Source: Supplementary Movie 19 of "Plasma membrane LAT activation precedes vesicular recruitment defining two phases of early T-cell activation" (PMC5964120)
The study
The authors use several kinds of high-resolution light and electron microscopy on Jurkat human T cells to ask how the signalling adapter LAT at the cell surface and LAT on internal vesicles each relate to microclusters, the small signalling assemblies that form when the T-cell receptor is engaged.

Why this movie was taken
It is a faster recording of vesicles near the activated surface. Jurkat cells express ZAP-70-apple (green; marks microclusters, sites of receptor signalling) and tagged VAMP7 (red; a vesicle protein that partly colocalizes with intracellular LAT). Cells were dropped on coverslips coated with stimulatory anti-CD3 antibody and imaged by TIRF-SIM, which shows only a thin layer next to the coverslip, about 5 min after stimulation. The text says ZAP-70 was imaged at the beginning and VAMP7 then every 200 ms, so small changes in green should be read with caution. Single panel, zoomed-in region of one cell; the printed clock runs from 0 to 12 s. Scale bar 0.5 µm.

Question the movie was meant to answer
How do VAMP7 vesicles behave close to the activated surface, and what is their position relative to ZAP-70 microclusters over time?

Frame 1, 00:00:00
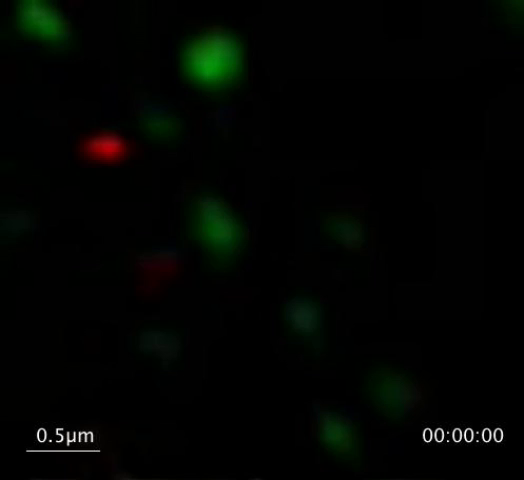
The basal membrane of this Jurkat T cell is about five minutes into signalling against anti-CD3. In T cells generally, engaged receptors are phosphorylated by Lck and recruit the kinase ZAP-70, which phosphorylates LAT so that further signalling proteins assemble into microclusters. LAT sits both in the plasma membrane and on internal vesicles. VAMP7, a SNARE protein that helps vesicles fuse with target membranes, marks some vesicles that may carry LAT. The experiment asks whether these vesicles arrive at microclusters, pause beside them, fuse or pass by.

Signalling is already established: about ten separate ZAP-70 assemblies, up to about 0.4 µm across, dot the contact. They vary in brightness, probably because they hold different amounts of ZAP-70. Because ZAP-70 was imaged at the start, they serve best as a map of signalling sites.

Few VAMP7 vesicles are within the thin layer near the coverslip. One is bright, about 0.4 µm centre to centre from a weak microcluster; a fainter one, perhaps deeper in the cell or carrying less VAMP7, lies about 0.5 µm from a stronger cluster. Neither clearly overlaps ZAP-70, and the membrane in the close-up has no obvious vesicle. A single frame cannot show whether the vesicles are tethered, moving or about to fuse.

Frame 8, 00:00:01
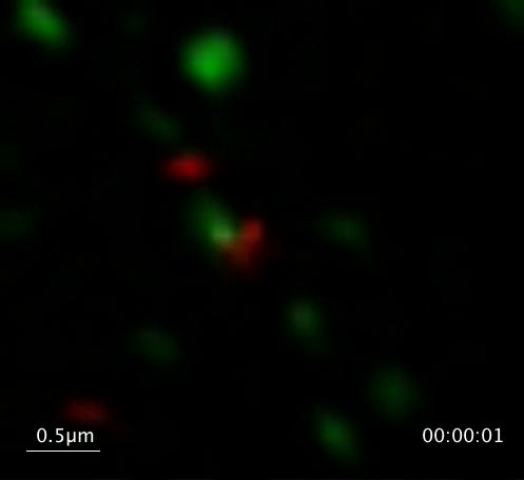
VAMP7 vesicles are trafficking past the signalling sites, while the ZAP-70 assemblies hold their places. The bright vesicle lingers for a few tenths of a second, then travels to the weak microcluster, partly overlaps it briefly, skirts it and continues toward the stronger central one, ending about 0.6 µm from its start. It dims during the encounter and then brightens again, so, if this is one vesicle throughout, it probably shifted in depth rather than fusing there. Motor transport along microtubules could produce this pause and run, but a loosely tethered vesicle drifting in the cortex could also do so.

Other vesicles enter and leave the thin layer within one or two 200 ms samples, so their identities are uncertain. VAMP7 now abuts and slightly overlaps the central microcluster's edge, perhaps on a vesicle that approached from the neighbouring cluster's side. The brighter patch at that edge is probably signal overlap rather than new ZAP-70 recruitment, and whether the vesicle docks there remains open.

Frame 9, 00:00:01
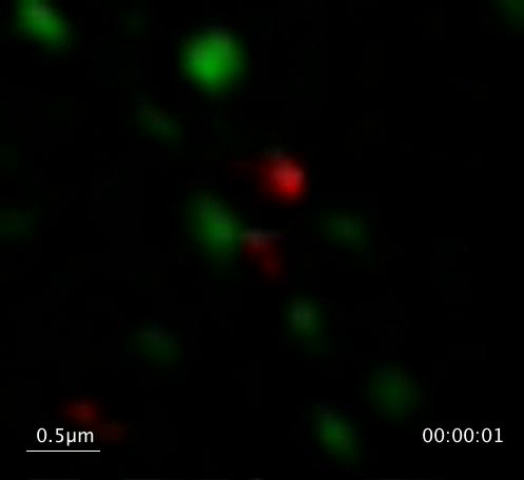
A bright VAMP7 vesicle now lies on the far side of the central ZAP-70 microcluster, but whether it is the one that skirted the weak cluster is uncertain. VAMP7 disappears from that earlier position, and a brighter, rounder vesicle appears about 0.7 µm away, separated from the central cluster by a clear gap. If this is one vesicle, it covered that distance in a single 200 ms step, about 3.4 µm/s, which is fast for microtubule transport and far too fast for slow drift in the cortex. A faint tail pointing back along that path favours a run. Equally, the first vesicle may have sunk while another rose into the thin layer, or part of the VAMP7 beside the cluster may have moved there.

The remaining VAMP7 beside the central microcluster dims and shifts outward by about 0.1 µm, so it may be sinking or moving off; no spreading signal indicates fusion. The bright patch on the cluster's edge has gone too, supporting overlap rather than ZAP-70 recruitment. A third vesicle, far from these two, barely moves, so mobility differs between vesicles.

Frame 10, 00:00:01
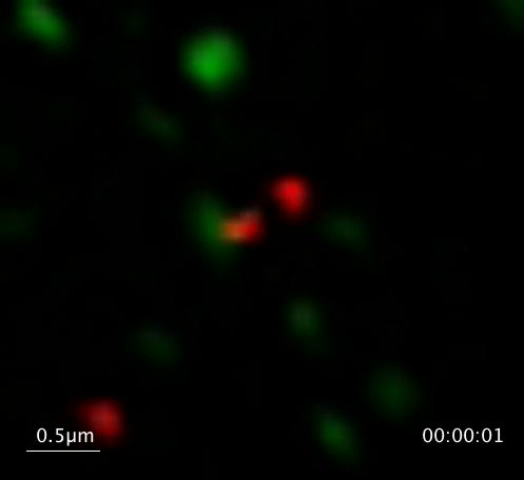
VAMP7 returns to the edge of the central microcluster. The dim remnant beside it is gone, and a brighter, compact vesicle about 0.2 µm away overlaps the edge of the ZAP-70 assembly. One vesicle probably swung back and rose toward the membrane, as a loose tether or a reversal of motor transport would allow, but a different vesicle surfacing as the first sank would look the same. The overlap shows proximity within the optical limit, not contact, and the concentrated VAMP7 gives no sign of fusion.

The bright vesicle beyond the cluster has moved only about 0.1 µm and stays bright, so whatever brought it there, it is now wandering locally near the membrane. It remains separate from ZAP-70. The distant third vesicle also brightens and its centre shifts by about 0.15 µm, so it is not stationary; it probably moved closer to the membrane.

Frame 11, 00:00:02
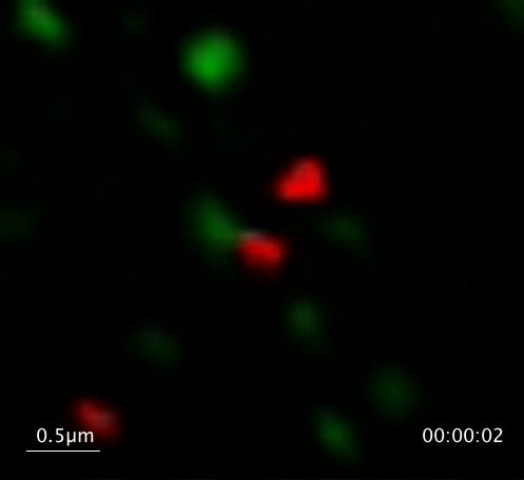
The VAMP7 vesicle at the central microcluster does not stay put. It slides about 0.2 µm outward and along the flank, so its centre is now roughly 0.4 µm from the cluster's centre and only its border still meets ZAP-70. The overlap patch disappears while the ZAP-70 assembly keeps its shape, as expected if the patch was coincident signal. The vesicle remains compact and becomes brighter, so it has probably moved away sideways while near the membrane rather than fusing or sinking. A loose or transient tether would allow this; stable docking over this interval is unlikely.

The bright vesicle beyond the cluster shifts only about 0.1 µm farther away, but its VAMP7 signal brightens and broadens into a wedge. It may have moved closer to the membrane, or a second, unresolved vesicle may have joined it. Fusion would be expected to let VAMP7 spread and fade, and that is not seen. The distant vesicle dims slightly and hardly moves, probably drifting a little deeper.

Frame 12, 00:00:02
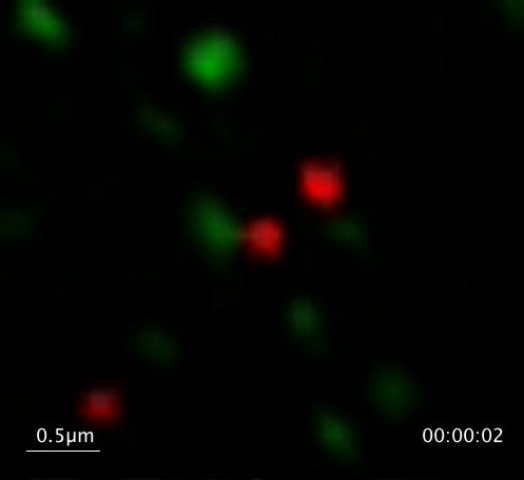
The VAMP7 vesicle at the central microcluster is exploring its flank rather than leaving. It slides about 0.1 µm back along the ZAP-70 assembly, but their centres stay about 0.35 µm apart and only a faint fringe of VAMP7 reaches the cluster. A loose tether or confinement in the cortical actin mesh would give this short, sideways wandering. The vesicle dims slightly but stays compact, so a small change in depth is likelier than fusion.

The bright vesicle beyond the cluster moves another 0.13 µm or so away from it, bringing its border up to the weak neighbouring microcluster. Its wedge rounds into a single spot, weakening the suggestion that a second vesicle had joined it; movement during the exposure may have produced that shape.

The distant vesicle shifts about 0.1 µm in nearly the same direction as the flank vesicle. Shared cortical movement or drift is possible, and the static ZAP-70 map could not reveal it, but the third vesicle's different path argues for some independent motion.

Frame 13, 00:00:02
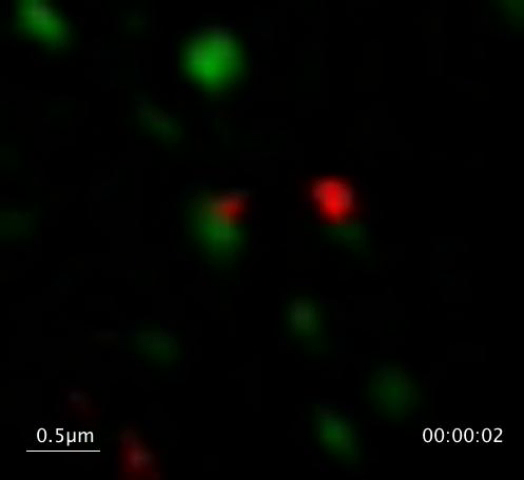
The VAMP7 vesicle beside the central microcluster probably swings back onto its edge. VAMP7 leaves the flank and reappears about 0.3 µm away, roughly 0.17 µm from the cluster's centre and clearly overlapping ZAP-70. Repeated departure and return fits a loose tether or a cortical pocket around the signalling site, although this step is longer than the earlier wandering. The signal is now smaller and dimmer, so the vesicle probably sits deeper; a different vesicle surfacing remains possible. Without a spreading halo, fusion has no support.

The bright vesicle moves about 0.12 µm toward the weak neighbouring microcluster and now meets its border while staying compact and bright, so it lies near the membrane but has not clearly docked.

The distant vesicle's bright spot is gone, leaving a faint trace nearby and a dim, elongated signal about 0.4 µm away. It may have run off while sinking, or another vesicle may have appeared. These divergent movements argue against the shared drift considered earlier.

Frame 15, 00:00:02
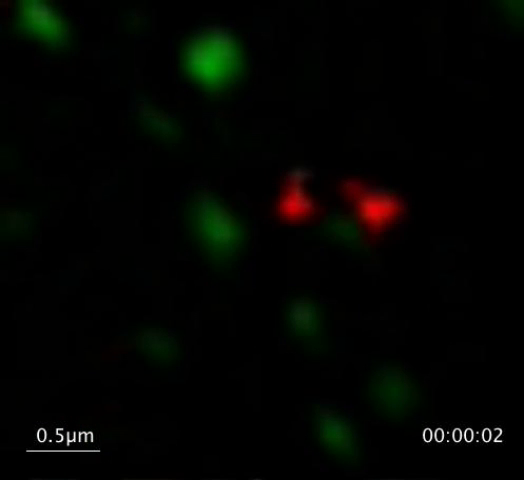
VAMP7 leaves the central microcluster, weakening the idea that a tether or cortical pocket kept a vesicle there. The signal at the cluster's edge fades and then disappears, while the ZAP-70 assembly keeps its shape. Meanwhile the bright VAMP7 vesicle stretches as it overlaps the border of the weak neighbouring microcluster, then moves about 0.2 µm onward. A second compact body appears about 0.55 µm from it, so the two flank that microcluster.

The bright vesicle does not dim as the second body appears, and its stretch did not point toward where that body emerged, so division of one vesicle is not favoured. More likely another vesicle rose into the thin layer, or the dim one from the central cluster surfaced after running about 0.4 µm, near 2 µm/s. Fission hidden by a rise toward the membrane remains possible, and sampling every 200 ms cannot settle it. Short tails on both bodies could be stretched membrane or blur from rapid movement; pulling by motors could produce either.

VAMP7 remains concentrated, so fusion is unsupported. The distant VAMP7 signal is gone from the imaged region, having sunk or moved away.

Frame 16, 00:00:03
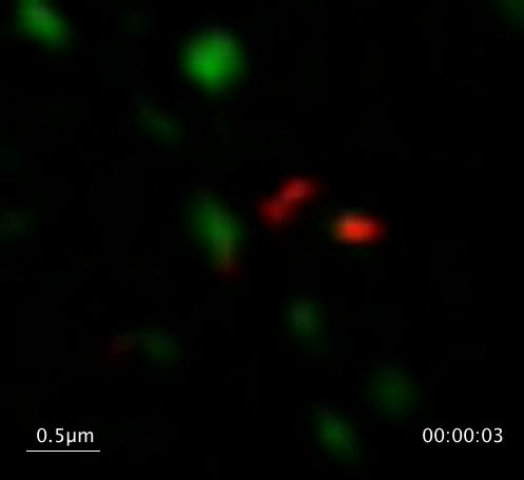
The bright VAMP7 vesicle swings back onto the weak microcluster. It moves about 0.2 µm and now covers most of the ZAP-70 assembly, their centres only about 0.1 µm apart, the closest this vesicle has come. It stays bright and compact, so it is near the membrane without sign of fusion. A loose tether or a motor reversal could bring it back, but one overlapping position does not show docking.

Its companion stays in place but dims and stretches into two lobes about 0.2 µm apart. It may be a tubule under tension, two closely apposed vesicles, or one vesicle moving during the multi-exposure SIM acquisition. Dimming suggests it sank slightly; spreading into the membrane should blur its outline, which is not seen.

Faint VAMP7 also appears at the central microcluster's tip and beside another weak cluster, probably from vesicles just entering the illuminated layer.

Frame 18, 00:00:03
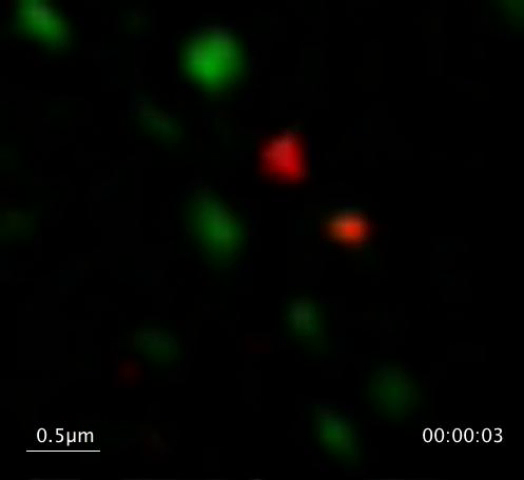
The two VAMP7 vesicles now behave differently: one lingers at a signalling site while the other travels through membrane without detectable ZAP-70. The vesicle over the weak microcluster shifts only about 0.05 µm and stays centred on it for about 0.4 s, strengthening the case for brief capture by a tether or the cortex. It shrinks and dims slightly, suggesting a small change in depth, and no VAMP7 spreads outward as fusion would predict.

Its companion moves about 0.3 µm in the same time, near 0.7 µm/s, farther from the central microcluster. A faint process briefly extends ahead of it along that path, as a motor pulling out a thin tubule could produce, though a second, dim vesicle is possible. The two lobes then give way to one broader, brighter body, probably because they drew together and rose toward the membrane.

VAMP7 at the central cluster's tip vanishes at once, a fleeting visit. The faint vesicle beside the other weak cluster drifts about 0.2 µm without engaging it.

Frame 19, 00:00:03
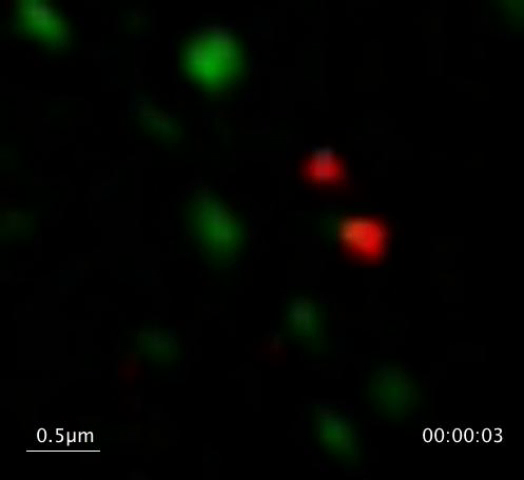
The VAMP7 vesicle at the weak microcluster is slipping off its centre without leaving, so any capture there is loose. It moves about 0.13 µm away from the central microcluster, exposing the far side of the weak ZAP-70 assembly but still covering most of it. Its VAMP7 signal also broadens and brightens about twofold. The vesicle probably rose toward the membrane, although a second vesicle could have joined it. The signal remains sharply bounded rather than spreading and fading, so full fusion has no support.

Its companion turns toward the same microcluster, moving about 0.28 µm and narrowing the gap between the vesicles from roughly 0.65 to 0.55 µm. In one 200 ms step, its speed is about 1.4 µm/s, within the range of microtubule motors. It shrinks and dims, probably sinking slightly. An exchange of identities would require a much longer jump and is less likely. The ZAP-70 map is unchanged.

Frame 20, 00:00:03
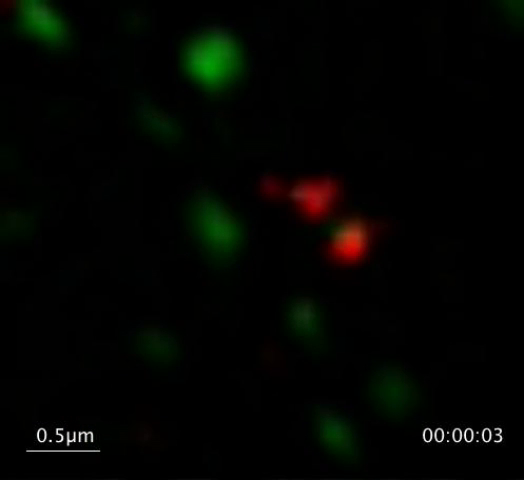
The VAMP7 vesicles are converging on the weak microcluster, and the bright one slips back onto it, supporting a loose, springy association or a motor reversal over a one-way exit. It moves about 0.1 µm back across the border of the ZAP-70 assembly, now overlapping much of it, and a faint process trails toward where it came from. Its slightly smaller signal may mean that it sank a little or that some membrane was drawn into that process.

The companion advances another 0.2 µm, closing the gap from about 0.55 to 0.37 µm, and broadens into a wedge. A dim VAMP7 body lies about 0.3 µm from it toward the central microcluster, joined by a narrow bridge. A motor could be pulling out a tubule, perhaps before fission, but a second vesicle arriving alongside would look similar. VAMP7 stays concentrated in compact bodies, so neither vesicle shows fusion.

The faint vesicle beside the other weak cluster has left that position, confirming a passing visit.

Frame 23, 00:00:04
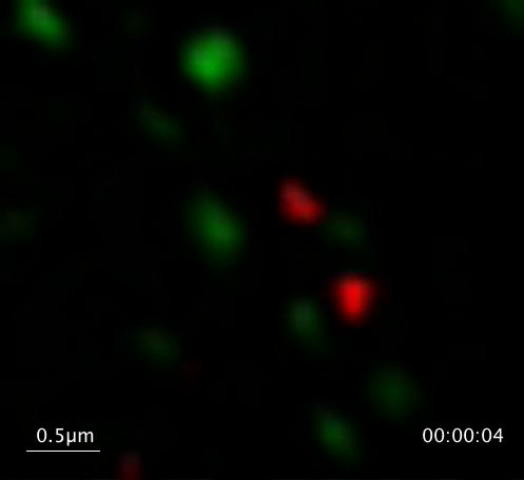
The bright VAMP7 vesicle leaves the weak microcluster, so its hold there was transient and the convergence described last time does not continue. It first stretches and dims across the ZAP-70 assembly, then appears as a small, faint body at the edge. Within one 200 ms sample a bright, compact vesicle lies about 0.35 µm farther on, now nearly 0.5 µm from the cluster's centre. If this is one vesicle, it sank, ran at roughly 1.7 µm/s and rose again. That fits release from a tether followed by motor transport, but a different vesicle surfacing as the first sank is also plausible. The dimming brought no spreading VAMP7, so fusion remains unsupported.

The companion becomes compact as the dim body and bridge vanish at once. This suits a tubule drawn back in better than fission, though a neighbouring vesicle could have sunk. It then wanders only about 0.1 µm per step, its border near the weak cluster. Another faint vesicle enters the illuminated layer far from both.

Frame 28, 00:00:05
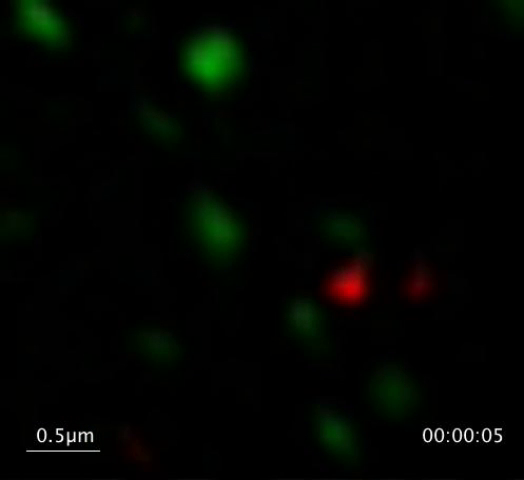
The bright VAMP7 vesicle has stopped running, so its exit from the weak microcluster was a short hop followed by a pause. For about a second its centre stays within roughly 0.1 µm, in the gap between two weak ZAP-70 assemblies and nearly 0.4 µm from each. It briefly stretches toward the one it left, then becomes compact again, as a vesicle tugged by a motor or held in the cortical mesh might. Holding near the membrane therefore does not require a microcluster centre.

The companion vanishes within one 200 ms step, leaving only a faint streak toward the weak microcluster, which is gone in the next sample. It probably sank or sped away; no halo supports fusion, though a very fast one could be missed.

A dim VAMP7 body then appears about 0.5 µm beyond the bright vesicle, away from ZAP-70. It more likely surfaced than budded off, since the bright vesicle loses little signal. Another faint vesicle surfaces briefly near a different weak cluster and is lost within about half a second.

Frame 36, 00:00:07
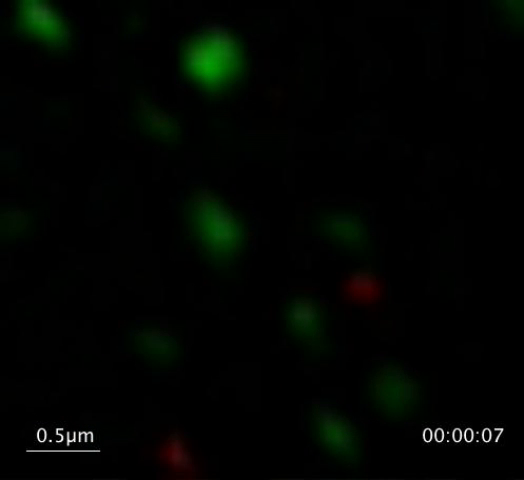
The bright VAMP7 vesicle is probably sinking away from the membrane after touching a signalling site once more. Its pause breaks into a back-and-forth excursion. It drifts to one of the two weak microclusters beside it, meets only its border for about 0.4 s, then moves back about 0.2 µm in one sample and onward by another 0.2 µm. It ends only about 0.1 µm from its start, so a motor changing direction or a slack tether fits better than docking. The vesicle then shrinks and dims stepwise without a halo, which favours sinking over fusion.

Its dim neighbour fades, returns with a faint bridge toward it, and is lost as a small spot surfaces elsewhere. The bright vesicle next broadens into a curved shape, so the two may have drawn together, though blur from its run could look similar.

Another VAMP7 vesicle, over 0.7 µm from any ZAP-70, brightens for one sample and then fades and fluctuates while wandering locally for over a second. Vesicles can therefore linger near the membrane away from microclusters, and these swings fit changes in depth better than steady bleaching. A very faint body also hovers about 0.5 µm from the brightest ZAP-70 assembly without reaching it.

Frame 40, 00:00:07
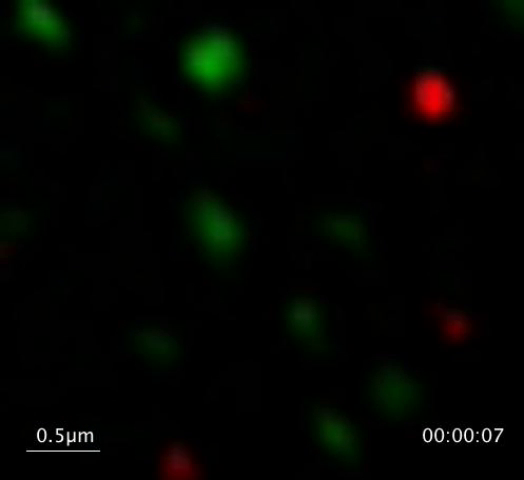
The dim VAMP7 vesicle was sinking rather than fusing, as the last note favoured, because VAMP7 comes back. The signal fades to a faint streak between the two weak microclusters, almost lost for about 0.4 s, then reappears and covers about 0.55 µm in two samples along one line, near 1.4 µm/s. A faint tail points back along that path. Steady direction at this speed fits motor transport along a microtubule, probably after release from a loose hold, though another vesicle could have surfaced. It ends about 0.6 µm from the nearest ZAP-70.

A much brighter vesicle surfaces within one sample in membrane without detectable ZAP-70. It stays in place for about 0.4 s, briefly elongating, then brightens, rounds up and moves about 0.27 µm, still roughly 0.8 µm from the nearest microcluster. It probably rose closer to the membrane; VAMP7 stays concentrated, without fusion. The distant vesicle keeps wandering locally. Approach to the membrane therefore does not require a microcluster.

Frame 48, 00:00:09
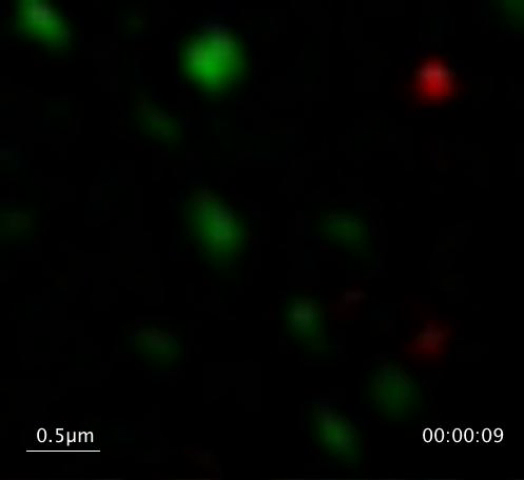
The bright VAMP7 vesicle lingers near the membrane without a signalling site, then begins to lose its hold. For over a second its centre wanders only about 0.1 µm as its outline changes from wedge to oval. Then it shifts about 0.13 µm farther from the central clusters, smaller and dimmer, still away from any ZAP-70. A loose tether or a cortical pocket would allow this confinement, and the dimming suggests sinking.

The vesicle that had been running stops: it veers about 0.2 µm toward the nearest weak microcluster, then wanders for over a second roughly 0.4 µm from it. Leaving its earlier line suggests it came off its track or switched to another. It briefly elongates, then fades to a diffuse patch. That blurring could be slow fusion, but the signal never brightens or spreads as a ring, so sinking or movement during exposure is likelier.

The distant vesicle swings about 0.28 µm out and back, fading until nearly lost. Although all three are dimmer, the bright one held its intensity until the last few tenths of a second, so bleaching is unlikely to explain this. Fainter VAMP7 appears briefly beside two weak clusters, without evident docking.

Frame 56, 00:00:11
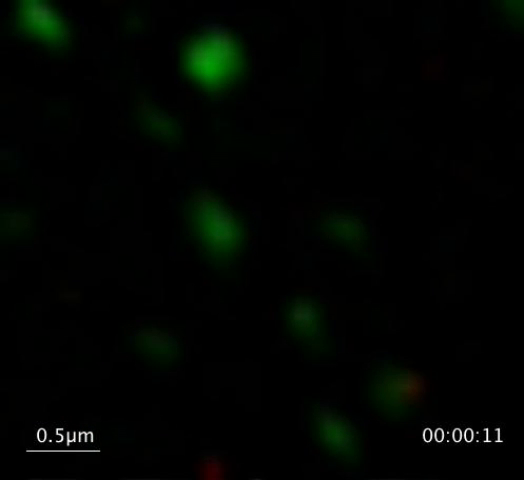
The VAMP7 vesicle that had been fading to a patch has neither fused nor sunk for good; it reaches a signalling site. It brightens, dims and brightens again while wandering locally, as depth changes or movement during exposure could produce. It then elongates toward the nearby weak ZAP-70 microcluster and covers about 0.28 µm within 0.4 s. VAMP7 now sits over that cluster's edge, about 0.12 µm from its centre, and stays there for about 0.4 s, though dimmer. A motor-driven step followed by loose capture fits, but this overlap does not establish docking.

The bright vesicle far from ZAP-70 shifts about 0.17 µm, shrinks, and is gone in the next sample. It left no halo, so it probably sank or ran off; a rapid fusion between samples remains possible.

The distant vesicle brightens abruptly, fades and partly recovers while drifting about 0.2 µm. Such recoveries again argue that bleaching is not the main cause of the dimming.

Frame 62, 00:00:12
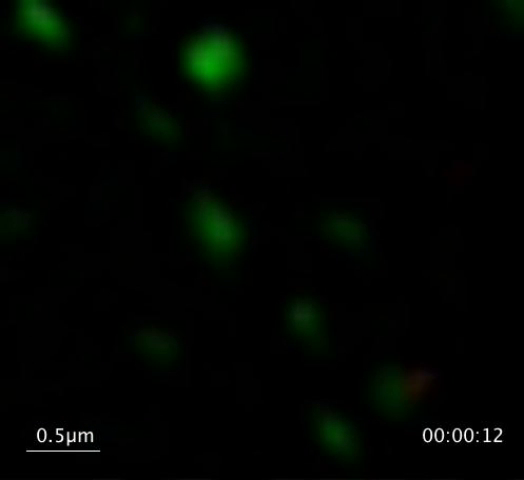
The VAMP7 vesicle at the weak microcluster is loosely engaged rather than docked. It brightens at the ZAP-70 assembly's edge, swings about 0.24 µm clear of it in one sample (roughly 1.2 µm/s), then returns within 0.2 s. It briefly elongates outward before settling on the border again, about 0.17 µm from the cluster's centre. A slack tether opposing motor pulls could produce this, although another dim vesicle, seen for one sample beside the neighbouring weak cluster, makes an identity swap possible. It ends dimmer, without a halo, so it probably sits deeper rather than having fused.

The distant vesicle shifts about 0.1 µm, fades and is lost by the end, probably sinking; one more VAMP7 vesicle flashes in and out far away.

Over these 12 s, vesicles repeatedly visited the mapped microclusters, but also lingered away from them, and none clearly docked or fused. LAT itself was not imaged, so its delivery remains untested here.

